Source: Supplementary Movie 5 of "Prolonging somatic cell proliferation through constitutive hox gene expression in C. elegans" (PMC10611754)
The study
The authors change the level of hox transcription factors, mainly LIN-39, in chosen somatic cells of C. elegans and examine how this affects the cells during larval development and in the adult. One of these cells is the gonadal anchor cell, which normally shows no detectable LIN-39 and rests in the G1 phase of the cell cycle.

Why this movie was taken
To follow one living animal carrying the integrated transgene zhIs150 (pbx-ACELp>lin-39::gfp), which drives GFP-tagged LIN-39 from an anchor-cell enhancer joined to a piece of the egl-17 enhancer. The worm is held in a microfluidic channel at 20 °C and imaged from the mid-L2 larval stage to young adulthood. Top: DIC, mid-sagittal section. Bottom: LIN-39::GFP, maximum intensity projection, grey. One image every 15 min; the printed clock (h:min from the start of imaging) runs from 00:00 to 72:00. Scale bar 20 µm.

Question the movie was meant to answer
How do the cells expressing LIN-39::GFP behave over this period, in signal, number and position?

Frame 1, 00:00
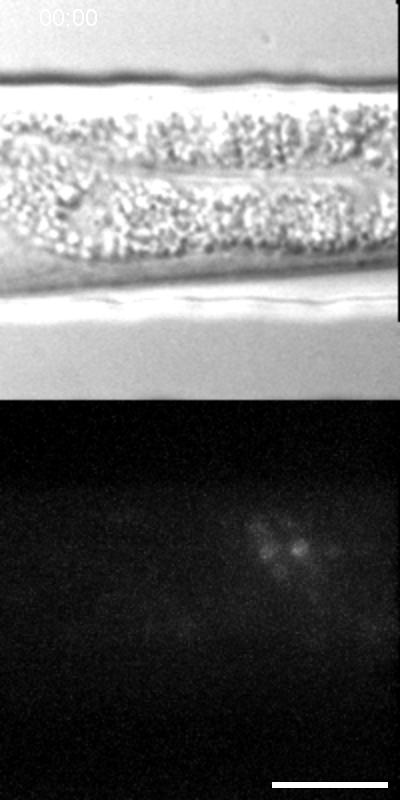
The anchor cell (AC) is a somatic gonad cell that organises the uterine-vulval connection. In normal larvae, Notch signalling between Z1.ppp and Z4.aaa in L2 selects one AC, while the other becomes a ventral uterine (VU) precursor. The AC stays in G1, secretes LIN-3/EGF to induce the vulval precursors beneath it, invades through the basement membranes in L3, and later fuses into the uterine seam cell. LIN-39 normally acts in those vulval precursors, supporting their competence and division, but is not detectable in the AC. Here the transgene forces LIN-39 into the AC, testing whether a hox factor out of place disturbs its arrest, number, position or fate.

At mid-L2 the larva appears intact, but the stretch of body in view is intestine, packed with granules on both sides of a narrow lumen; the gonad and AC cannot be recognised. Two dim signals about 3 µm wide, roughly 6 µm apart, lie with fainter ones inside this intestine. Their place among the granules makes autofluorescent gut granules much likelier than LIN-39::GFP in the AC, its VU partner or AC daughters. No signal of nuclear size stands out ventrally, so this frame says nothing yet about whether the AC has switched the transgene on.

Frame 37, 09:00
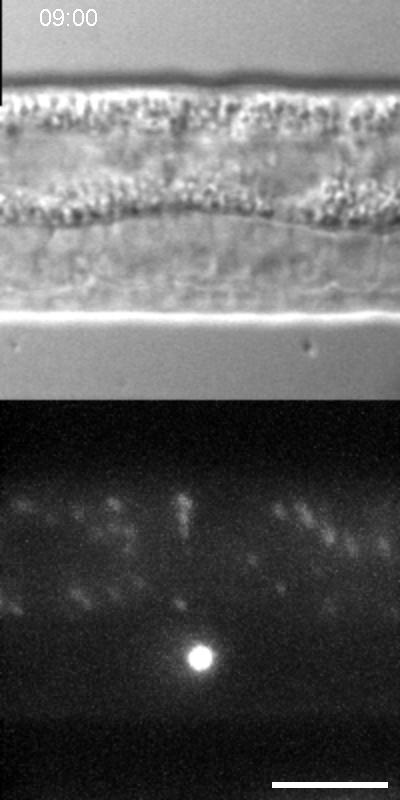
One gonadal cell, almost certainly the AC, now holds a strong nuclear pool of LIN-39::GFP and has remained a single cell. Its round nucleus, about 4 µm across, is already labelled in the ventral gonad when it comes into view at 00:30, brightens about two and a half fold by 02:00, and clips the display from about 02:45. That rise fits the AC enhancer switching on fully as the cell commits to its fate, with stable fusion protein accumulating. The rise is not steady: the signal drops below clipping around 06:45–07:15 and recovers by 08:30, while the gut granules do not dim. A brief fall in synthesis, perhaps around a moult, would fit, but nothing here marks a moult.

No second labelled nucleus appears beside it, so ectopic LIN-39 has not visibly forced division so far. The cell also keeps its place in the gonad, above the ventral epidermis that contains the vulval precursors, with no overt vulval invagination yet. Similar dim specks persist throughout the intestine and are probably autofluorescent gut granules. Because the first frames showed a different stretch of body, exact GFP onset remains unknown.

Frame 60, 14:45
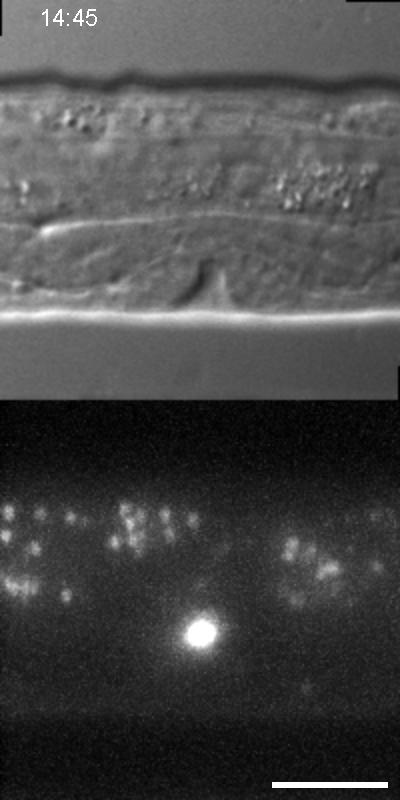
The induced vulval epithelium now undergoes morphogenesis, with the LIN-39-expressing AC still single and positioned at its apex. A shallow ventral groove appears by 12:00, then deepens into an invagination about 10 µm tall by 14:45, marking the approach to or start of L4. This implies that the vulval precursors were induced, divided and began forming a lumen, so ectopic LIN-39 has not blocked the AC's LIN-3/EGF signalling. Invasion is plausible, but the basement membrane is not resolved well enough to prove it.

The AC nucleus moves dorsally, from about 10 to 14 µm above the ventral surface, mostly before the groove appears, probably lifted as the vulval tissue beneath it thickens. It stays undivided. Its LIN-39::GFP area becomes slightly larger and more oval by 13:45, which could mean nuclear growth or simply more protein spreading the clipped signal; neither demonstrates exit from G1. A very faint ventral spot nearby might be weak vulval expression, but is too dim to assign.

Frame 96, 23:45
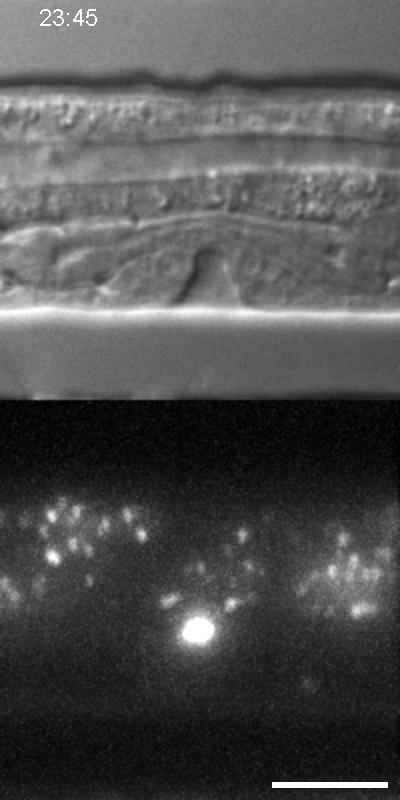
The vulva is slowly enlarging its lumen in early L4 while the LIN-39-expressing AC stays single and in place. The cavity changes little until about 19:15, then opens, and by 23:45 it is taller, broader and rounder at the top, flanked by distinct vulval nuclei. In other work, secreted chondroitin proteoglycan swells this lumen osmotically. The early pause might reflect the L3–L4 moult, though no shed cuticle is visible.

The AC nucleus stays about 14 µm above the ventral surface as the apex rises toward it. Its LIN-39::GFP turns oval and hazy at 17:45 and 22:15 but is compact again by 23:45. Since these changes reverse and no second nucleus separates, they probably reflect tilt, focus or some cytoplasmic protein, not mitosis. The nucleus has not left the apex, so there is no sign yet that the AC has joined the uterine seam.

The faint ventral spot keeps its place at the vulval flank, so it is probably a real, weakly expressing vulval or neighbouring cell rather than an AC daughter.

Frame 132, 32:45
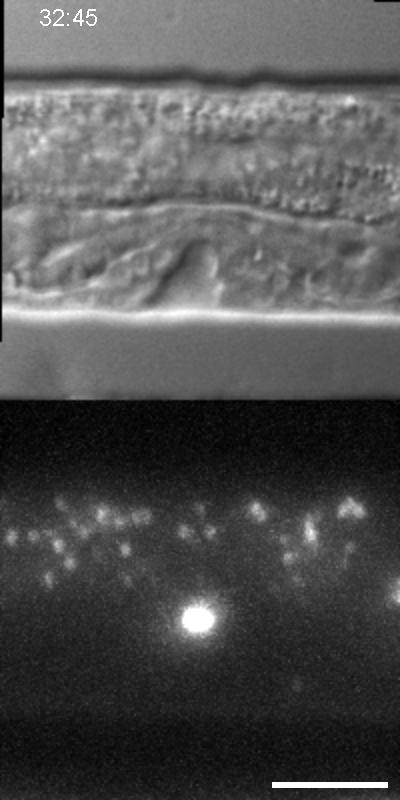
The vulva stays at an early L4 shape for most of these nine hours and the LIN-39-expressing AC stays single at its apex; the only clear movement is late. The lumen holds near its previous size until about 29:45, then by 32:45 reaches roughly 12 µm in height and leans to one side. Over the last hour and a half the AC nucleus rises about 1.5 µm, to about 16 µm above the ventral surface. The overlying gonad also bulges slightly further into the intestine, so the cell is probably being carried up by growing vulval and uterine tissue rather than migrating.

LIN-39::GFP remains strong, as expected for continued expression or a stable protein. It is drawn out or fringed to one side at 26:30–26:45, 27:30, 29:00 and 32:00. At 26:30, 27:30 and 29:00 the gut granules are drawn into rows of repeated dots, so the worm was sliding during the z-stack; the fringes are probably that movement, not cytoplasmic protein or mitosis. Each vanishes by a later frame and no second nucleus forms.

In normal animals at 20 °C, the vulval apex is already flat and capped by the AC about four hours after the L3–L4 moult (PMC4464634). Development in the channel is therefore much slower here, and the AC's lack of change cannot yet be blamed on LIN-39.

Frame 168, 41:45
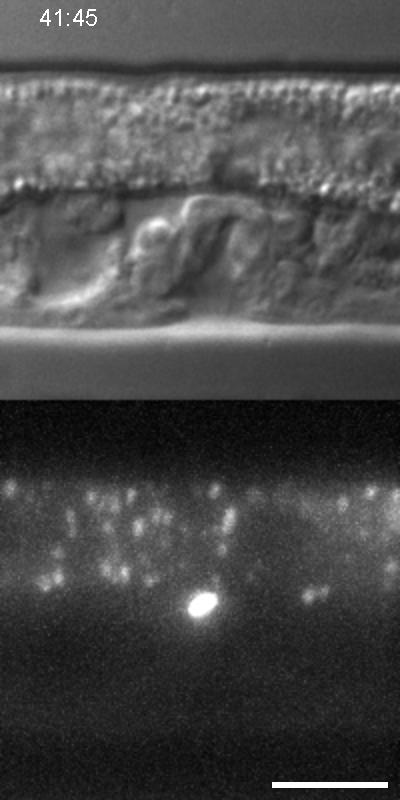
The vulva and uterus now enter mid-L4 growth together, and the LIN-39-expressing AC rides up on them. The vulva grows into a tall, folded dome, probably as its cells rearrange into stacked rings. From about 37:00, fluid-filled spaces resembling the uterine lumen open beside the dome under the intestine. The AC nucleus rises steadily from about 16 to 22 µm above the ventral surface yet stays at the apex, so upward growth of tissue explains this better than migration.

The nucleus flattens from about 6.5 to under 5 µm thick by 37:15 while keeping its length, perhaps squeezed against the dome's roof. At 38:45 LIN-39::GFP forms a bar 11–13 µm long, about twice its usual length. It is still long at 39:00 and one compact oval again by 39:30. The gut granules stay mostly compact, unlike in earlier sliding frames, so worm movement during the z-stack explains this less well, though a single jump could. Stretching of the cell or an attempted division is possible; no separate daughters appear.

Normally the AC fuses with surrounding uterine cells into the uterine seam syncytium (PMC8783044). Here its nucleus remains at the apex, and no other nuclei gain LIN-39::GFP, as sharing a cytoplasm might allow. Fusion may be delayed or blocked, but the membranes are not resolved.

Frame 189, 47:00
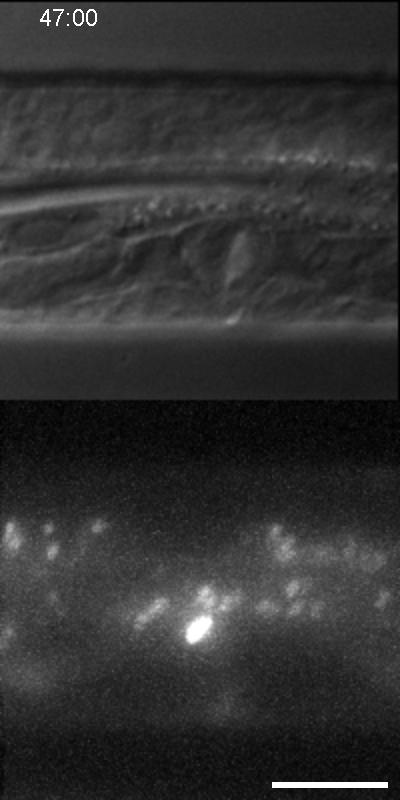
The vulva closes and settles toward its adult form, and the LIN-39-expressing AC comes down with it, still single. The dome collapses mostly between 42:30 and 44:30 into a narrow slit, which by 47:00 reaches a small notch at the ventral surface. This fits late-L4 eversion, when toroids and attached muscles reshape the vulva, around the adult moult; no shed cuticle is visible. Normal vulvae reach full collapse about nine hours after the L3–L4 moult (PMC4464634), so this animal remains roughly threefold slow.

The AC nucleus sinks from about 21 to 16 µm above the ventral surface but keeps its place, some 6 µm to one side of the slit's top, so the subsiding tissue probably carries it. LIN-39::GFP stays strong and mostly a tilted oval; a rounder outline at 45:15 and a curved smear at 45:30 are transient. The nucleus has not moved far along the uterus, but fusion remains unresolved.

From about 45:00 a faint signal also appears along the vulva itself. The egl-17 gene is normally active in vulC and vulD into adulthood (PMC1857733), so weak vulval LIN-39::GFP from the enhancer's egl-17 piece is plausible, as is cuticle autofluorescence.

From 44:30 the intestine and gonad shift markedly between frames, suggesting renewed movement after lethargus. The long smooth channel in the gut from 45:00 may be its lumen, opened by feeding.

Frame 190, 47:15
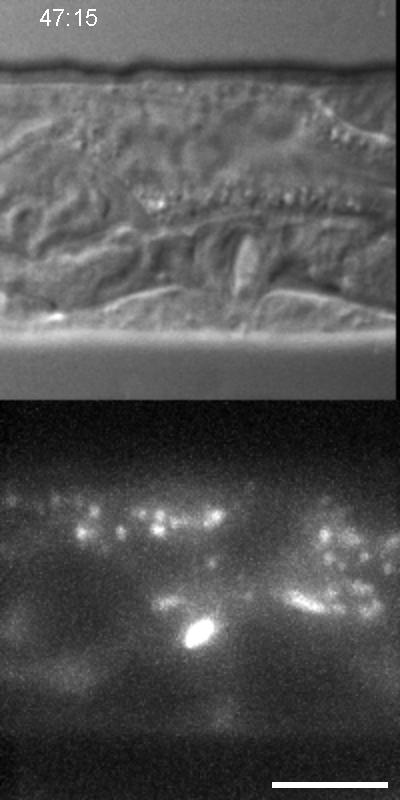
The LIN-39-expressing AC does not change in this quarter hour, while the organs around it move. Its nucleus remains one compact, tilted oval, strong in LIN-39::GFP, about 16–17 µm above the ventral surface and still just to one side of the vulval slit's top. No daughter appears, and the small offset from the slit is within frame-to-frame wobble.

The intestine's autofluorescent granules, by contrast, rearrange over many micrometres, and the smooth channel in the gut is no longer in view. Arched, folded tissue, probably proximal gonad or uterus, shows at one side of the vulva. This mobile gut and gonad slide past a nucleus that keeps its place, so the AC is probably held by its attachments to the uterine and vulval epithelia. The rearrangement fits body or gut movement after lethargus, although a shifted focal plane would add to it.

The vulval slit and the curved tissue borders beside it, perhaps ventral epidermis or muscle, look as they did before 47:00, so their faintness in that frame was probably focus rather than a change in the vulva. AC fusion remains unresolved.

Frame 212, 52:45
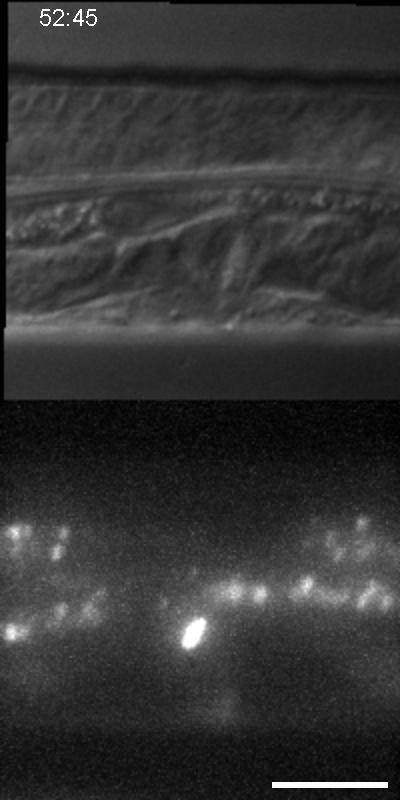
The young-adult-like vulva has largely settled, and the LIN-39-expressing AC remains a single cell locked to it while gut and gonad move beside them. The AC nucleus stays about 17 µm above the ventral surface, just to one side of the slit's top. LIN-39::GFP spreads sideways at 50:00 and again at 51:15, when gut granules are drawn into rows of repeated dots, so that is movement during the z-stack. A lobed outline at 51:45 is gone by 52:45, leaving one tilted oval. None of these is evidence of division.

Granule-lined intestinal walls border a smooth channel up to about 8 µm wide in many frames to 51:00, which narrows to about 3 µm by 52:45. This supports a gut lumen, probably filling and emptying as the worm feeds, although a shifted section could contribute. Dorsal to it lies finely textured tissue with a blunt end, probably a distal gonad arm full of germ cells. Folded tissue beside the vulva comes and goes, at 48:15 and 51:15.

The vulval slit keeps its position and looks fainter at the end, perhaps from focus. A weak signal along the vulva persists. No embryos are visible nearby. Some eight hours after the dome's collapse, LIN-39::GFP is still concentrated in one unmoved nucleus, which strengthens the case that AC fusion is delayed or blocked, without proving it.

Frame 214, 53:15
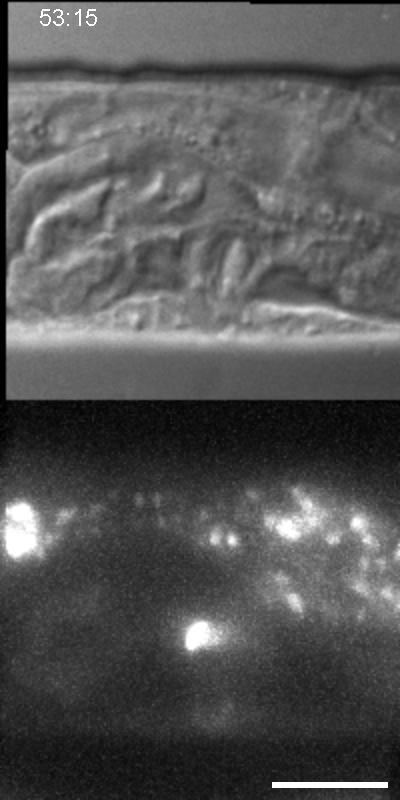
Folded proximal gonad or uterus comes into view again beside the vulva, with the gut displaced, while the LIN-39-expressing AC stays anchored. Little differs at 53:00, but by 53:15 a broad arched tissue with sharply folded inner borders lies on one side of the vulva. The intestine's granules are displaced dorsally, leaving a region beneath without granule signal. Similar folds showed briefly at 47:15, 48:15 and 51:15, so this is probably the same organ exposed by a body slide, roll or contraction rather than a new growth. It could be uterus, spermatheca or gonadal sheath; no oocyte or embryo is recognisable, so ovulation is unproven.

The AC nucleus keeps its height and its place beside the slit. Its LIN-39::GFP looks rounder, with a haze on the vulval side, probably motion or cytoplasmic protein; no daughter separates.

A second intense signal, about 6 by 9 µm, appears some 30 µm away among gut granules. Sudden arrival at that distance argues against an AC daughter; autofluorescent gut material is likelier, though another expressing cell moving into view is possible. The slit is clear again, so its earlier fading was focus.

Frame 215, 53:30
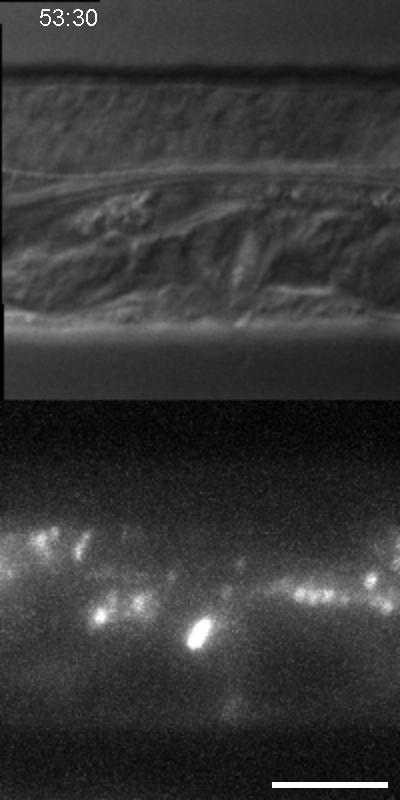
The gonad and gut return to almost the arrangement of 52:45, while the LIN-39-expressing AC stays fixed beside the vulva, still single. The sharply folded, arched tissue is gone, and the narrow gut lumen again runs as a long smooth boundary above the vulva. A change that reverses within 15 minutes fits the worm sliding, rolling or contracting, or a shifted section, not lasting uterine growth. The finely textured tissue dorsal to the gut, with hints of small round nuclei, is again in view and is probably a distal gonad arm full of germ cells.

The AC nucleus keeps its height of about 16–17 µm. Its LIN-39::GFP is again a sharp tilted oval without the haze, which therefore gives no evidence of division or fusion.

The intense distant signal has vanished, supporting mobile gut material over a second LIN-39-expressing cell. Two dimmer signals about 11 and 17 µm from the AC coincide with a patch of granules visible in DIC, so they are probably autofluorescent gut granules, not daughters. The weak signal along the vulva persists.

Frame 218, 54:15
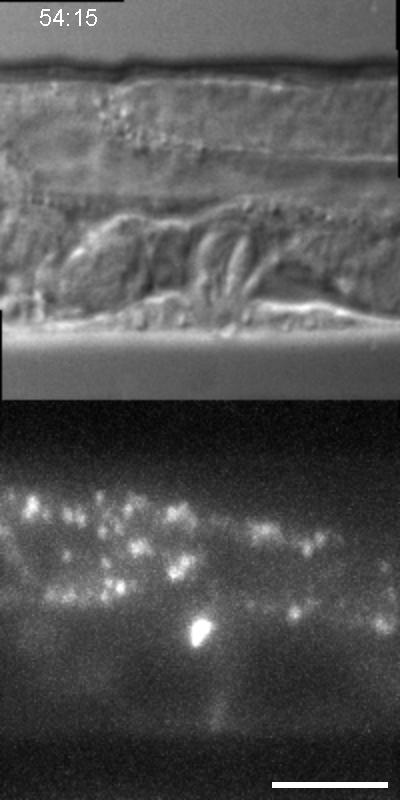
The gonad and gut settle over this interval, while the LIN-39-expressing AC stays fixed and single beside the vulva. The textured dorsal tissue shows its blunt end about 20 µm to one side of the vulva, bordered by granular gut. In normal adults the distal gonad arms reach back dorsally toward mid-body, so this is probably a distal arm and its tip, strengthening the germline reading.

Beside the vulva a rounded lobe some 15 µm across stands out from 53:45. It was already there in earlier sections, so it is probably a lasting fold of uterus, and it is too small for an embryo. The broad, sharply folded arch of 53:15 does not return here, which leaves it as a passing exposure.

The AC nucleus holds its height near 17 µm. Its LIN-39::GFP looks wedge-shaped at 53:45 but returns to a compact oval, with no daughter beside it. The faint streak along the vulva, present since about 45:00, is sharper at 54:15 and could be weak vulval LIN-39::GFP or cuticle autofluorescence.

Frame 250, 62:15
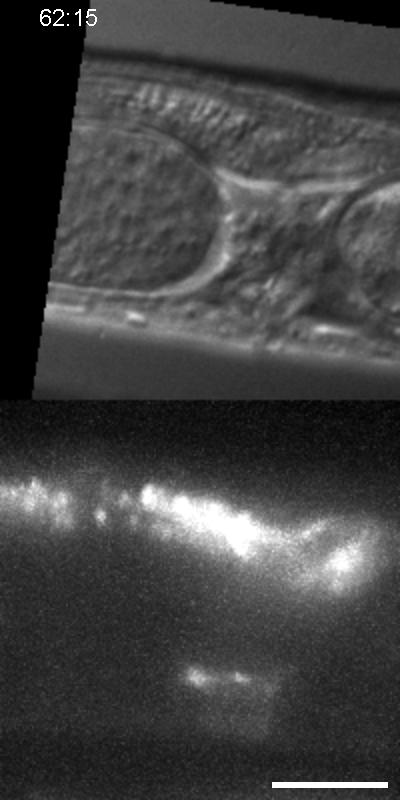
The uterus fills with large oocytes or embryos, and the AC beneath it loses height, dims, and stops showing a single nuclear signal. A large granular body lies beside the vulva by 54:30, a second rounded, sharply edged one by 55:15. From about 60:00 smooth bodies up to 28 µm tall, most likely eggs in utero, slide over the vulva and back. They press the intestine dorsally, probably bunching its autofluorescent granules into the intense patches.

The AC nucleus sinks from about 17 to 13 µm above the ventral surface by 58:15, then to 10 µm by 60:30, probably pushed down with the uterine floor. LIN-39::GFP fades steadily from about 55:00 and barely clips after 61:00, so less protein is probably held there.

A weak shoulder about 3 µm from the nucleus at 61:15 is followed at 61:45 and 62:00 by a faint second focus 5.5–6 µm away. By 62:15 the two are nearly equal, 7–8 µm apart, joined by a thin line over the vulva. Its return in consecutive frames makes motion blur a poor explanation. Late AC division is the simplest reading; a nucleus pulled apart or fragmenting, protein shared through late fusion, or a weak neighbour unmasked as the AC fades remain possible. No mitotic figure is seen.

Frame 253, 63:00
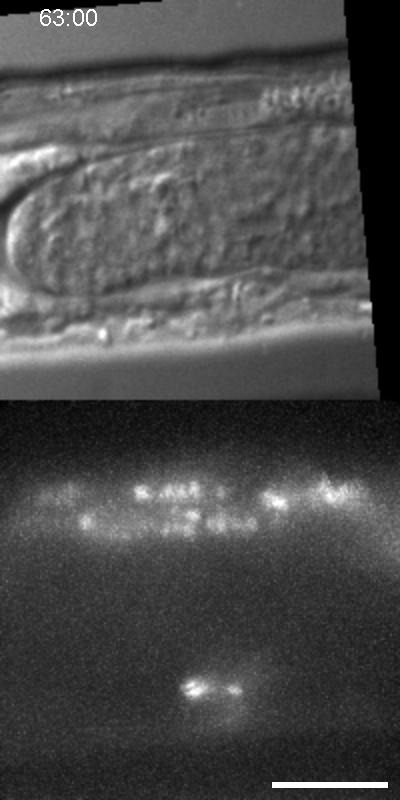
The uterus now carries one large egg directly over the vulva, and the LIN-39::GFP beneath it remains split into two foci. Until 62:45 two eggs flank a gap above the slit. At 63:00 a granular body about 27 µm tall spans that site, probably moved along the uterus by muscle contraction or squeezed by body movement, although a different section could contribute. The granules suggest an embryo or oocyte, but no blastomere borders are clear. None is laid, and the egg flattens the gut above it.

The two foci have now been seen in every frame since 61:45. They lie 6–7 µm apart and 10–11 µm above the ventral surface, the weaker at about 70–95% of the stronger one's brightness, both with a gap and with an egg above them. So neither motion blur nor the egg's position accounts for them, and division of the AC into two nuclei is the leading reading. In another larva with this transgene, AC division gave two equal, separate nuclei within about 30 minutes. That clean step was not seen here, so one stretched or fragmenting nucleus, or late uterine-seam fusion, is not excluded. A faint stalk below the foci is the longer-standing vulval signal, probably weak vulval LIN-39::GFP.

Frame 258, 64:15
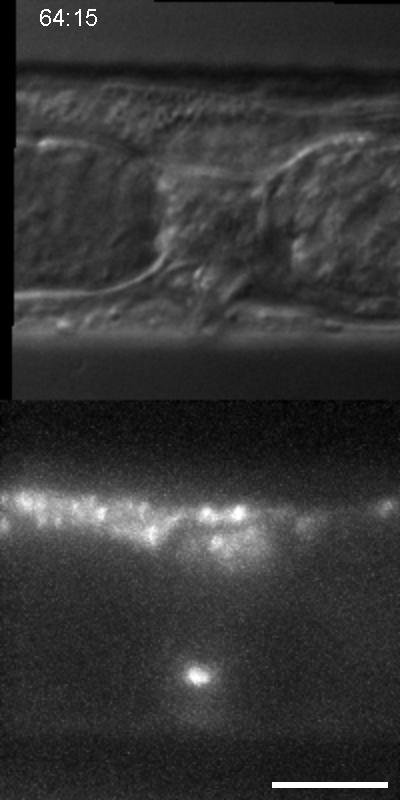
The eggs slide along the uterus again, and the LIN-39::GFP foci beneath them come together. The two foci are 6.4 µm apart at 63:15. They close to about 3.5 µm at 63:30 and 63:45, where they run together as a thin bar, and lie about 2.6 µm apart at 64:00, the second now a weak shoulder. By 64:15 there is one spot 3–4 µm across. Meanwhile one egg's end extends well past the vulva until 63:45, then retreats about 25 µm, opening a gap above the slit between two eggs.

The total LIN-39::GFP stays in the same range throughout, so protein is being rearranged, not lost. Two nuclei attached on either side of the slit and brought together by tissue movement would give this stepwise approach. One deformable AC nucleus stretched and then released would also. The merging therefore does not exclude division, and one compact frame cannot count nuclei that overlap in the projection. The egg's load and pull from uterine or vulval muscles could each move them.

The labelled cell or cells stay about 10 µm above the ventral surface, and no egg is laid. The faint signal below persists.

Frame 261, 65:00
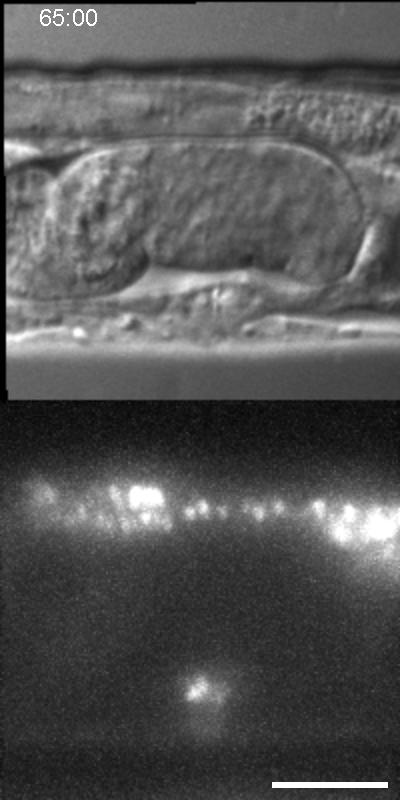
The uterus moves a large, smooth-edged egg back over the vulva, while the LIN-39::GFP beneath stays close together but not as one clean nucleus. Two eggs still flank the site through 64:45, though the gap between them narrows and reopens. By 65:00 one body about 23 µm tall spans it and overlaps a more granular neighbour, probably shifted by uterine or body-wall contraction. Its lower side has a broad clear notch between two rounded ends. That shape suits an embryo beginning to fold, with fluid inside the eggshell, better than a round early egg. The gut above is squeezed to a thin row of granules, with the rest bunched at either side. No egg is laid.

The labelled cell or cells stay about 10 µm above the ventral surface. LIN-39::GFP has a weak second signal about 3.5 µm away at 64:30, is a tilted bar about 6 µm long at 64:45, and by 65:00 is one main spot with a separate dimmer one 4 µm away, half as bright. The second signal thus keeps reappearing when the spot loosens, which favours a second nucleus lying close by, though cytoplasm or stretching could mimic it. The bar precedes the egg's arrival, so egg load alone does not set the spacing. The faint stalk toward the vulval opening persists.

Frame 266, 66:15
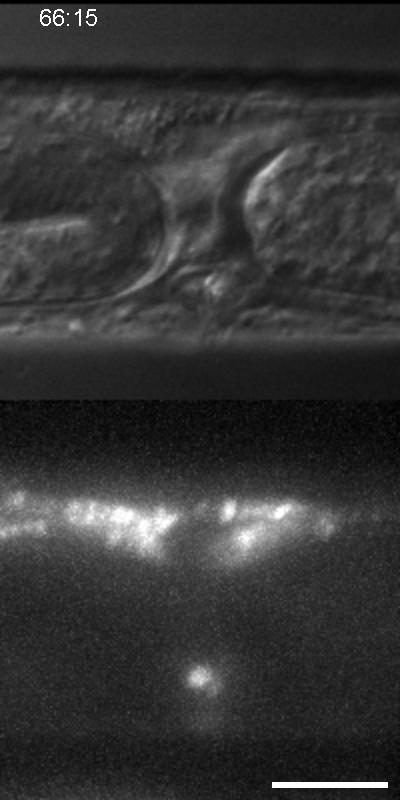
The uterus shuttles its large bodies over the vulva and back, while the LIN-39::GFP beneath opens into several foci and closes again. A gap opens by 65:15, where the gut sags between two bodies at 65:30. One body covers the vulva again at 66:00, then the gap returns by 66:15; nothing is laid. The body nearest the vulva is notched at 65:15–65:30, bent over on itself at 65:45, and has a long inner fold at 66:15. This is an embryo folding and lengthening inside its shell, so an embryo well past gastrulation is still in the uterus.

LIN-39::GFP spreads at 65:15, then at 65:30 and 65:45 forms two equal foci nearly 6 µm apart with a third, dimmer one between and just below them. At 66:00 and 66:15 it is one bright spot with a dimmer shoulder 2.5–3.5 µm away. The foci separate along the body axis, so rolling alone cannot merge them; tissue movement must bring them together. Two AC-derived nuclei on either side of the slit would explain the equal pair. The lower focus sits at the head of the vulval stalk and could be a weakly expressing vulval cell or another AC descendant. Deformation of one nucleus now has to produce three spots, which makes it less likely but not impossible.

